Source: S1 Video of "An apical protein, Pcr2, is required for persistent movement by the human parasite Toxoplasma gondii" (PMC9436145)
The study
The authors look for new proteins of the parasite's cytoskeleton by pulling down partners of the known protein Centrin2. They choose one, Pcr2, tag it, delete it, and test what it does in the parasite's cycle of host cell invasion, replication and exit.

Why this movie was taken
It is part of the basic description of where Pcr2 is. The parasites are not knockouts: Pcr2 carries the green fluorescent protein mNeonGreen at its 3' end, at its own gene locus. Freed parasites were settled onto a nearly confluent monolayer of host cells (human foreskin fibroblasts or BS-C-1 monkey kidney cells; which one is not stated for this movie) and filmed live at 37°C to catch invasion. Two columns show two examples. Upper panels, labelled Pcr2: mNeonGreen fluorescence in grey. Lower panels: the same fields in transmitted light (DIC). Frames are 1.5 s apart, 21 frames, about 30 s in all; no clock is printed. Scale bar 5 µm.

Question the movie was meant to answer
Where is the Pcr2 signal in the parasite during host cell invasion, and does it change over time?

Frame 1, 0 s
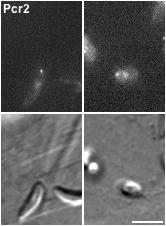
*Toxoplasma* is an obligate intracellular parasite, and its crescent-shaped tachyzoite drives itself into a host cell apical end first. In earlier work, the apex was shown to carry the conoid, a motile tubulin cone topped by preconoidal rings, through which micronemes and rhoptries secrete adhesins and the proteins of the moving junction. Actin and myosin beneath the plasma membrane then pull the parasite through that junction, usually within tens of seconds. Centrin2, the bait that led to Pcr2, is found at several cytoskeletal sites, including the preconoidal region, so the test here is where tagged Pcr2 sits during entry and whether it stays there.

In the left example, Pcr2 is concentrated in a small spot at one tip of the parasite, probably its apical end, with weaker diffuse signal in the body behind. This parasite is about 7 µm long and shows no constriction, so it appears to be still outside, lying on the fibrous-looking host cell.

The right parasite looks shorter, probably because it is tilted. Its Pcr2 signal is strongest toward one end, over a hazy body, and that end has weaker DIC contrast. It could already be starting to enter, but one frame cannot show this.

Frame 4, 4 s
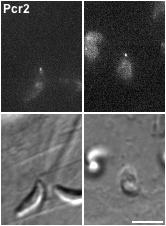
The right parasite now appears to be entering its host, with Pcr2 at the leading tip. Over about 4 s its front end swings through nearly a right angle and the Pcr2 spot travels about 3.4 µm, staying at that tip as soon as it can be made out. The spot becomes distinct mainly because it moves clear of the body's haze, which also fades; the spot itself is no brighter, so nothing here suggests recruitment of more protein. Behind the tip, the front of the body is a faint outline in DIC, and the strongly contrasted part shrinks toward the rear. This supports the earlier suspicion of entry: host cytoplasm would match the parasite's refractive index better than medium does, though tilt and focus contribute too. The spot ends slightly ahead of the diffuse body signal, as expected for a protein at or near the conoid; an extended conoid is possible but unresolved here.

The left parasite has barely advanced. Its front narrows slightly and its rear swings a little, while Pcr2 stays at the tip, so there is no clear entry yet.

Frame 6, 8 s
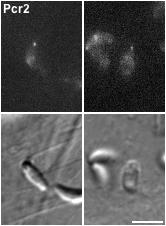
The left parasite now glides, and by the end of the interval it is probably starting to enter. Its Pcr2-marked apex travels about 4 µm in 3 s, within the gliding speeds known for tachyzoites, while the rear swings across behind it. A twisting, helical glide driven by actin and myosin would explain this. In mid-glide, at 6 s, the Pcr2 spot is dim and lies about 1 µm short of the visible tip, as expected if fluorescence was recorded just before DIC while the cell moved. By 8 s it lies about 1.5 µm beyond the strongly contrasted front edge and to one side, and that body has shortened slightly. The same recording lag would leave the spot behind the tip, not ahead of it, so it cannot easily explain this. The diffuse signal is strongest in the front half of the contrasted body and fades toward the rear. The apex may have bent into host cytoplasm, though tilt could contribute.

The right parasite keeps going in more slowly, its apex advancing about 1.5 µm. Its front is a longer, paler outline and its rear loses contrast, while neighbours that appear to be outside stay strongly contrasted. Pcr2 remains at the leading tip; its dimming since 4 s is probably focus, so loss of protein cannot be inferred.

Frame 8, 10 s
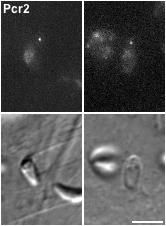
The left parasite now looks committed to entry. Its Pcr2-marked apex advances about 1 µm, mostly in the first half of the interval, while the front edge of the strongly contrasted body barely moves. The rear is drawn toward that edge, shortening the contrasted part from nearly 6 to about 4.5 µm, and the gap ahead of it to the Pcr2 spot widens. Tilt alone would not readily separate the spot from the body this way. The stationary edge is probably the entry site, where a junction anchored to the host would let actin and myosin pull the parasite through. The junction itself is not visible.

The right parasite advances under 1 µm, and its rear follows. Nearly its whole body is now a pale outline, so it is probably mostly inside, whereas the adjacent pair keeps strong contrast as one member swings. Its Pcr2 spot has brightened again at the leading tip, which fits a focus change better than loss of protein at 8 s. Pcr2 shows no redistribution in either parasite.

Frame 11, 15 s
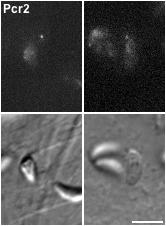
Both parasites keep moving apex first, but the left one has slowed. Its Pcr2-marked apex creeps about 0.5 µm over the interval, near 0.1 µm/s, the front edge of the strongly contrasted body stays put, and the rear is drawn in by about as much. The gap from apex to that edge therefore widens slightly, to about 3 µm in a cell that was 7 µm long, which fits continued passage through a fixed entry site. In other work, normal tachyzoites pause briefly with about a third of the body inside, and the nucleus is a major obstacle at the junction (PMC6893294). The slow phase here comes at a similar stage, and the diffuse signal still lies in the part behind the front edge, so the nucleus may be resisting passage. The nucleus is not marked, and host cortex resistance or a lull in actomyosin drive remain possible.

The right parasite moves steadily: its tip advances about 1 µm and veers toward the neighbouring pair, while its pale rear follows with little shortening. The whole cell is translating, as expected late in entry, but closure of the vacuole cannot be seen. One neighbour swings across its outline, then bends away, still strongly contrasted and apparently outside.

Pcr2 stays apical in both. Both spots are dimmer by the end; bleaching contributes, but the right spot drops abruptly while its body signal fades only a little, so focus is the likelier main cause and loss of Pcr2 is not shown.

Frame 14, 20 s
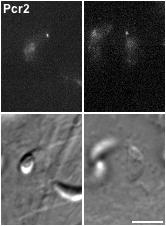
The left parasite speeds up again, so the slowing noted at 15 s was a pause rather than a failed entry. Its Pcr2-marked apex advances about 1 µm at a fairly even pace while its rear is drawn up by slightly more. The strongly contrasted part becomes a compact, rounder bulb of roughly 3.5 µm. Its forward edge tapers toward the Pcr2 spot, and the diffuse signal now stretches that way too, consistent with the body being squeezed through a narrow opening by actomyosin. The opening itself is still unresolved.

The right parasite's apex advances about 0.7 µm and its outline fades further into the host background, so it is probably almost entirely inside. The adjacent parasite pivots until it looks foreshortened but keeps its strong contrast, suggesting it remains outside.

Pcr2 stays at both leading tips. The right spot re-brightens early in the interval, and the left one dims and then recovers, so the dimming at 15 s was most likely focus, not loss or bleaching.

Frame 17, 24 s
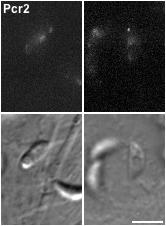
The left parasite is passing most of its body through the entry site. A pale outline grows ahead of the strongly contrasted bulb, which shrinks from about 3.5 µm to a rear cap of under 2 µm, while the boundary between them barely moves. The diffuse body signal shifts forward with that outline, so cell contents are crossing too. This strengthens the case for a fixed junction: actomyosin probably draws the cell through, and its front widens again in host-matched surroundings. The apex advances about 1 µm, with the rear following by slightly less.

The right apex advances about 0.6 µm. Its whole pale outline is now crisper, so its fading at 20 s was probably largely focus, not deeper entry. No strongly contrasted rear remains, fitting near-complete entry. Its neighbour swings back to a long, strongly contrasted crescent, apparently still outside.

Pcr2 stays at both leading tips; the left spot dims and smears only in the last frame, so tilt or focus is likelier than loss.

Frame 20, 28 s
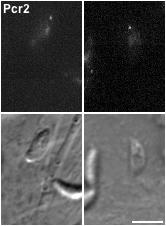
The left parasite brings nearly all of itself through the entry site. Its strongly contrasted rear cap flattens to a thin rim while the waist ahead of it barely moves, and the paler body now makes up almost the whole outline. Its Pcr2-marked apex advances about 2 µm at an even pace, faster than before, and its rear about 1 µm, as the cell turns slightly and lengthens. Less remaining resistance at the junction could explain the speed-up, though flattening into the focal plane would also add apparent travel. Sealing of the vacuole cannot be seen.

The right apex creeps only about 0.4 µm, consistent with actomyosin drive subsiding once inside. Its two strongly contrasted neighbours straighten into a line and glide off one behind the other, reaching over 1 µm/s; one is now partly out of view, and both still look extracellular.

Pcr2 remains at both leading tips. The left spot sharpens again, supporting tilt or focus for its smear at 24 s, so Pcr2 shows no visible redistribution through almost complete entry.

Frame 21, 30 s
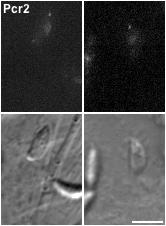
The left parasite is finishing entry: its Pcr2-marked apex moves about 0.5 µm further into the host and its rear follows by slightly less. Its paler front tapers to a point just behind the Pcr2 spot, while a thin, strongly contrasted rim persists at the rear. The last bit of the cell may therefore still be at the entry site, and neither closure of the junction nor sealing of the vacuole can be judged.

The right parasite has almost stopped, its apex shifting under 0.2 µm, consistent with motility being turned down after entry. Strongly contrasted, apparently extracellular parasites remain at the edges of both fields.

Pcr2 stays at both leading tips. Both spots are dimmer, but a spot on an extracellular parasite fades too, favouring focus or bleaching over an invasion-linked loss. A faint dot at the left parasite's rear has travelled with that end since about 24 s, so it is probably a real basal signal rather than noise; whether it is tagged Pcr2 or autofluorescence cannot be told. Across the movie, Pcr2 is a stable apical component during entry, consistent with a place at or near the conoid; localization alone does not show its function.

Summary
*Toxoplasma* enters a host cell apex first. From earlier work, the apex secretes proteins that form a host-anchored junction, and actomyosin beneath the parasite's membrane pulls the cell through it. The left tachyzoite starts apparently outside. By 8 s it has glided and turned, with its Pcr2-marked apex probably entering. From 10 to 15 s, the apex lies nearly 3 µm ahead of the front edge of the strongly contrasted body, and that edge stays nearly still, as expected at a fixed entry site. Progress is slow from about 9 to 15 s, resumes by 20 s, and brings most of the body through by 24–28 s. At 30 s a thin, strongly contrasted rear rim remains, so entry may not be finished.

The right tachyzoite apparently begins entering by 4 s, is a pale outline by 10–15 s, and nearly stops by 30 s, probably inside. Neighbours keep strong contrast and appear extracellular. The junction, motor activity and vacuole sealing are inferred, not seen.

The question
Pcr2 is concentrated in a small spot at the apical tip, which leads entry, with much weaker diffuse signal in the body and, late in the left parasite, a faint rear dot of unknown origin. It shows no visible redistribution. The left parasite is the clearest case: the spot is at the tip at 0 s and remains there at 8, 15, 24 and 30 s. The right spot is unclear at 0 s but leads from about 2 s onward. The movie answers the position question clearly, and persistence clearly at this resolution. It only partly answers whether the amount changes: the right parasite's body signal falls smoothly by about 60% and the empty background by about 70%, pointing to bleaching, and focus and tilt make the spots dim and recover. It cannot place Pcr2 within the apical complex, detect protein turnover, or show its function; other work counts it among preconoidal ring proteins (PMC12819142).

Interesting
1. The left parasite slows midway (about 9–15 s, near 0.1 µm/s), then resumes. Normal tachyzoites are known to pause with about a third of the body inside, and the nucleus is a major obstacle at the junction (PMC6893294), so the nucleus is a likely cause; host cortex resistance or fluctuating drive are alternatives. Slowing of the projected apex is fairly certain; its cause is not. Imaging many entries in 3D with junction (RON), nuclear and host actin markers would help separate these.

2. The Pcr2 spot often sits slightly ahead of the diffuse body signal, including at 30 s. The conoid is known to protrude in gliding and invading parasites (PMC4711953) and may stay extended here, or the tip may simply exclude the diffuse signal. Confidence is low. Super-resolution imaging with conoid-base and apical polar ring markers would test this.

3. The diffuse signal stays in the left parasite's rear at 15 s, then lies farther forward at 24 s. Bulky contents, perhaps the nucleus, may cross late, which would fit the pause in point 1. The shift is moderately certain, but its source is unknown and could include autofluorescence. An untagged control and a nuclear marker would test this and the faint rear dot.

